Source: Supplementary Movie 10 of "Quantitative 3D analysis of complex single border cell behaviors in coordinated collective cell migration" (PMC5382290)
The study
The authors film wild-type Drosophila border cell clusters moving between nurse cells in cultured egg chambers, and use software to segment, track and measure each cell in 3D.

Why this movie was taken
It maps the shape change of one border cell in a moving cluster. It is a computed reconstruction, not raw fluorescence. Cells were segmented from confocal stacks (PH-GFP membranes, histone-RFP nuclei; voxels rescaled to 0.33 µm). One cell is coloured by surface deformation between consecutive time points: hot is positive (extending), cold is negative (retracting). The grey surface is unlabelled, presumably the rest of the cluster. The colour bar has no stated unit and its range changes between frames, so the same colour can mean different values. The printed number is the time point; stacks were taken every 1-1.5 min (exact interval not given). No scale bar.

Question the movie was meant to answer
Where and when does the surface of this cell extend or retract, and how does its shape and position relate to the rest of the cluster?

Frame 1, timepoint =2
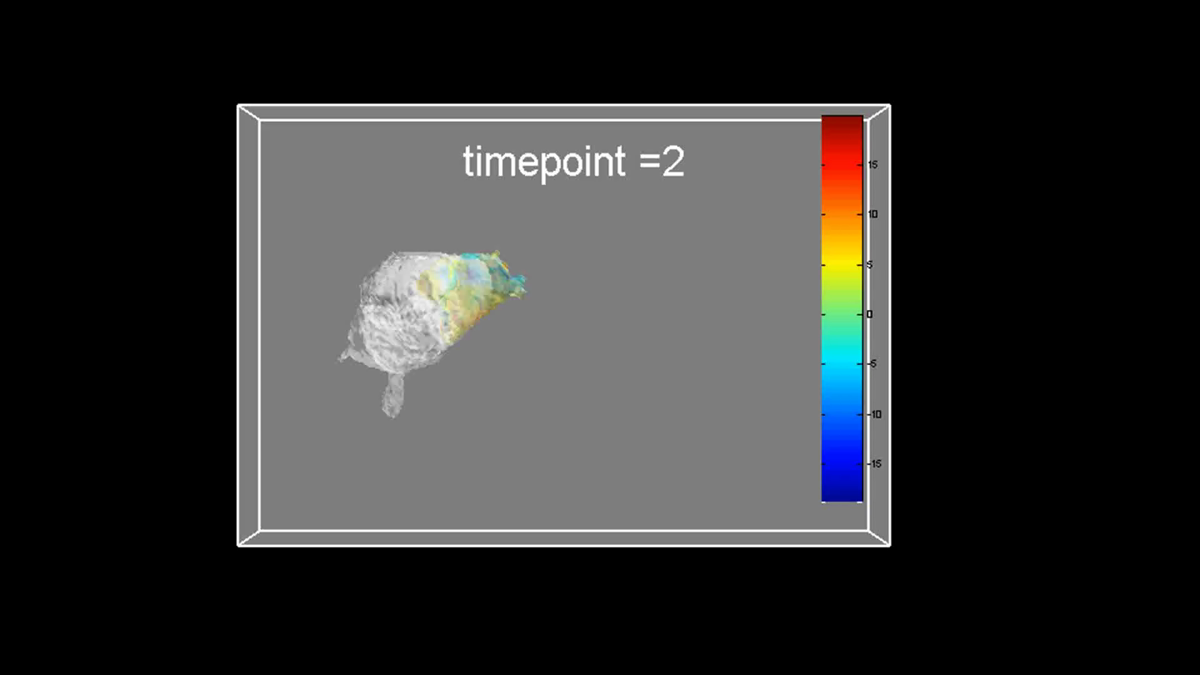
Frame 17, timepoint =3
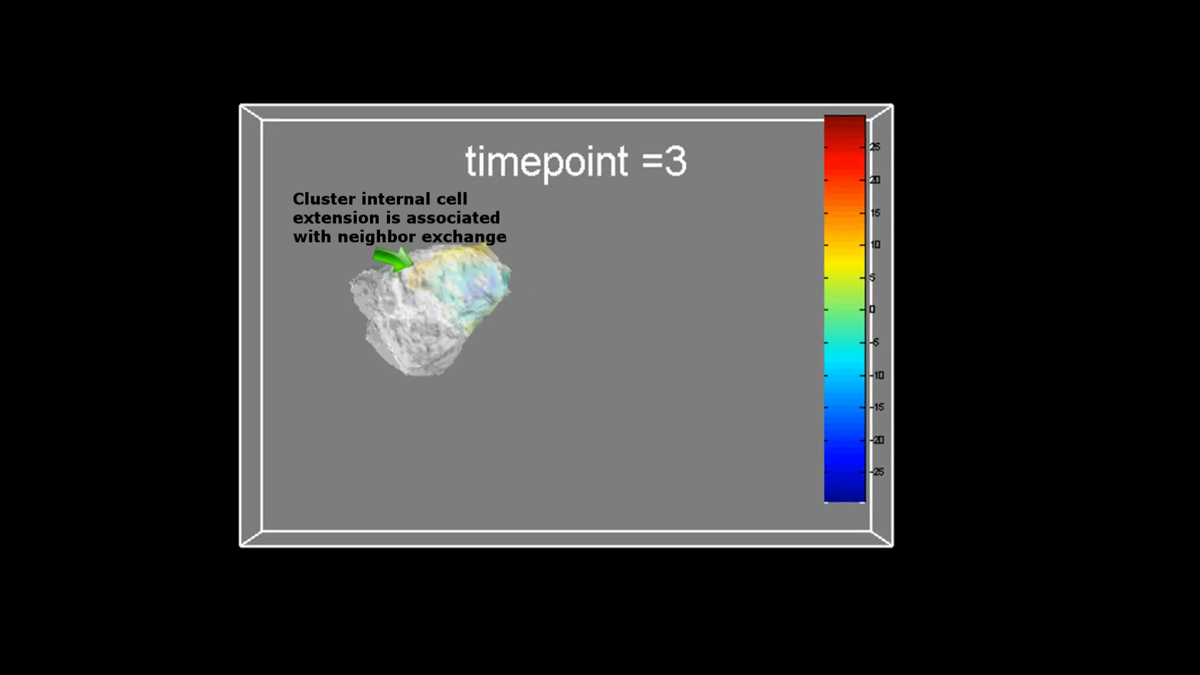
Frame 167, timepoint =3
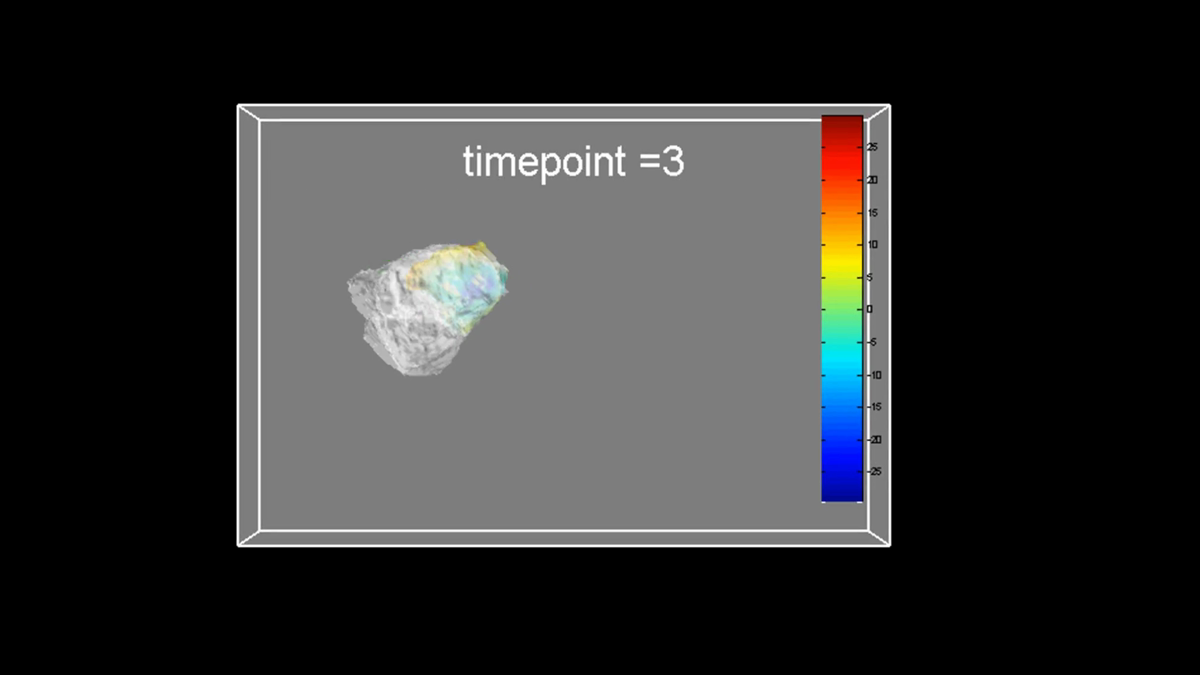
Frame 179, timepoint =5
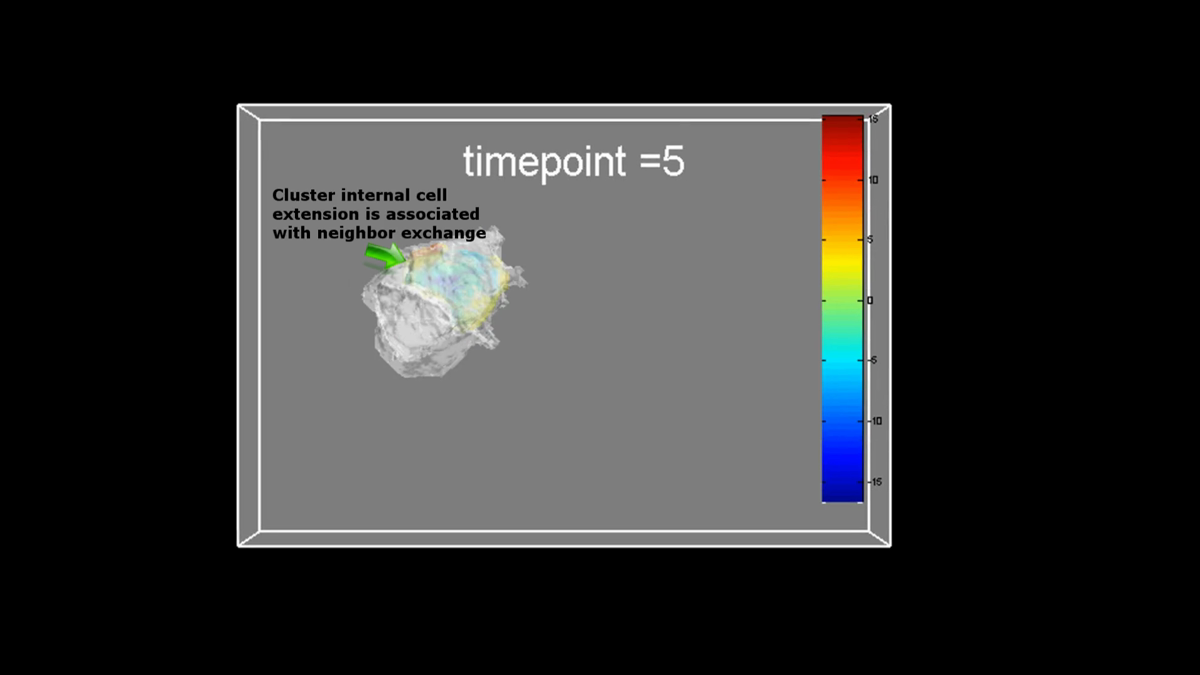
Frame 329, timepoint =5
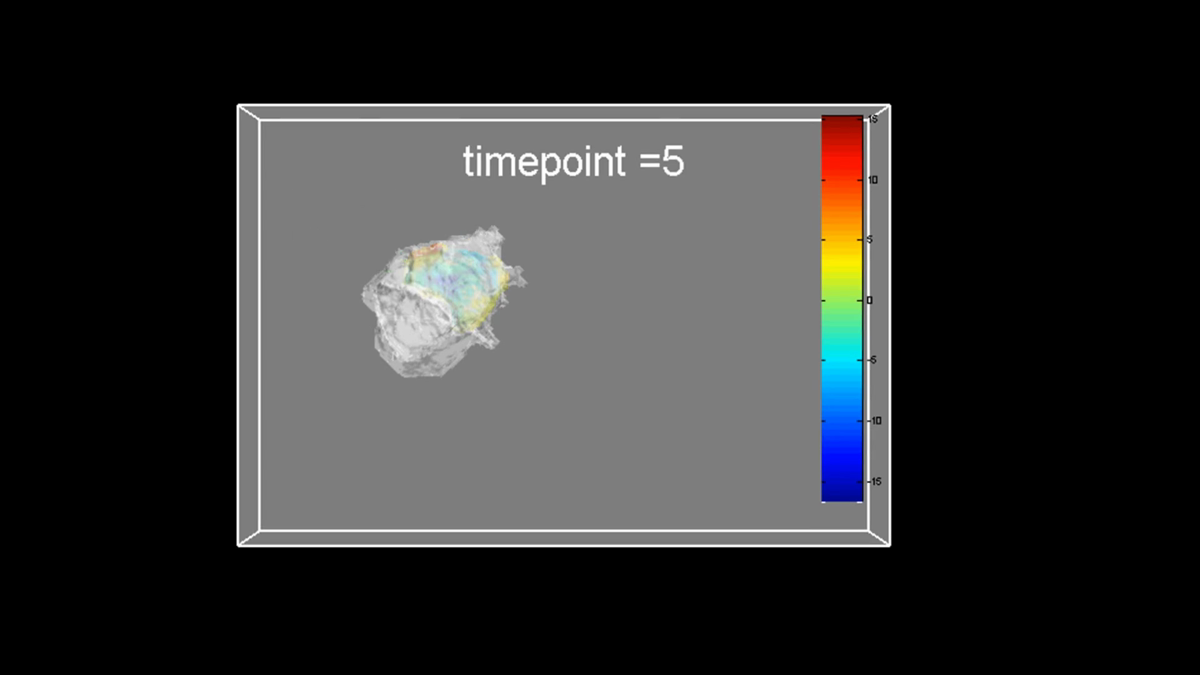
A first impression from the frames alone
Different cells appear to send their leading protrusions along the same line, one after another. The frames show the foremost tip at nearly the same transverse level each time. The mapped cell's tip at 2, the neighbour's paddle at 7-8, its shrunken remnant at 12 and the mapped cell's taper and arm at 16-23 lie almost on one straight line, each later main push reaching farther. The owner changes but the route does not. From other work, nurse cell packing and junctions bias where border cells can advance. I infer that an external track, or material left by the first protrusion, directs whichever cell is beside it. Direction would then be stored in the substrate more than in a leader. A shared chemoattractant axis is the simpler rival explanation.

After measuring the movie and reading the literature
Two cells take turns probing one forward line
In one migrating fly border cell cluster, the front protrusion of one cell was replaced by a neighbour's and then by the first cell's again, all along nearly the same line in a flat view; whether a shared gap between nurse cells or just a common travel direction causes this was not tested.

Border cells move as a cluster through clefts between nurse cells. Do successive leading cells push along the same route, and does the route lie outside them? The tests that would settle the second part (nurse cell membranes, tip depth, a chance model) could not be run, so the cause is open.

What is seen: in 1 cluster, 3 of 3 leads by 2 cells share nearly one line in projection. The foremost tip stays at y 269-302 px at all 26 time points, SD about 8 px, in a body about 130 px tall. The mapped cell owns it at 2-4, a neighbour at 6-12, the mapped cell again from 16. Later pushes reach farther, partly because the cluster advances. The line is loose: in the last lead the tip wanders 33 px and the arm forks. At 3-4 and 13-14 the front is blunt and says nothing. The neighbour's process has gone before the last arm starts, so the line is re-used, not handed over.

The lead changes are real. Movie 6 shows the same cluster: its light-blue nucleus follows the mapped cell within 2.5% of box size, and the teal nucleus leads while it is set back. A label swap is unlikely.

Whether the route is external is inferred. The tip line stays fixed while the body core shifts about 27 px, and an off-axis process persists at lower right. Both fit discrete openings, into which the paper says protrusions squeeze. Nuclear depth from Movie 6's insets is mixed (hand calculation, with an axis choice that the code alone left nearly tied): the returning cell matches the neighbour's depth, but the first lead differs by about a third of the cluster's depth spread. So 1 of 2 lead changes is compatible with a single cleft by this proxy. A shared axis toward the oocyte explains nearly as much; the paper reports strong protrusion alignment in running clusters.

Independent movies do not repeat it (0 of 3, by eye). In Movie 9 two leading cells hold parallel prongs; in Movie 11 one leader's prongs swing; Movie 12 has no lead series.

The source covers lead turnover, neighbour exchange and protrusion direction; in the parts read I found no comparison of successive leaders' paths. Guidance by tissue topography is already stated in a paper opened in part. I read this as one small case of known path constraint or shared direction. A mark left by an earlier protrusion has no support. The deciding test is raw three-marker stacks: do both tips lie between the same nurse cell membranes?

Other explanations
1. Shared chemoattractant or travel axis alone (about 37%). For: forward tips lie along the direction of cluster advance; the paper reports protrusion alignment above 0.7 in running mode. Against: the line stays fixed while the body moves about 27 px across it, weak because a distant target is fixed too. Not separated from the best guess by any test here.
2. Material or a groove left by the first protrusion (about 3%). For: later pushes go farther. Against: part of that is cluster advance; the first leader's nucleus is at another depth; the front is blank at 13-14; no deposit is visible.
3. Geometric selection, the rightmost point of a round body (about 5% as full explanation). Explains 3-4 and 13-14, not the long processes at 6-12 and 16-27.
4. Different depths or clefts that overlap only in projection (about 5% for all leads). Supported for the first versus second lead by nuclear depth, not for second versus third.
5. Cell label swap in tracking: unlikely; Movie 6 nuclei show the two cells moving back and forth separately.

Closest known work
Nearest opened: PMC5382290 (source): same cluster, lead turnover, protrusions between nurse cells. Left as new: only the comparison of 3 successive leads' lines in one cluster.
PMC13128136 (phase-field model, opened at keyword passages): states that migration is guided by tissue topography and chemoattractant gradients, and models propulsion along cluster-nurse cell interfaces; in those passages it does not follow successive leaders.
PMC8103818 (Dai et al. 2020, "Tissue topography steers migrating Drosophila border cells"): not opened, known only through its citation in PMC13128136; probably the closest result for an external path.
PMC6718686 (Misshapen): abstract opening only: protrusions restricted to leader cells.

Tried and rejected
Two segmentations failed by catching the box edges; the third is used. Label swapping was tested with Movie 6 nuclei and rejected. The inset camera fit left two axis assignments nearly tied in mean error (4.4 and 4.6 px). By hand, shifts of the red marker between 8, 15 and 23 favour depth being vertical in the oblique inset (the other misses by about 18-20 px), but this contradicts the near tie in code and was not rerun. Not run: chance model, tip depth, quantification of tips in Movies 9 and 11. The last two searches did not return the topography paper.

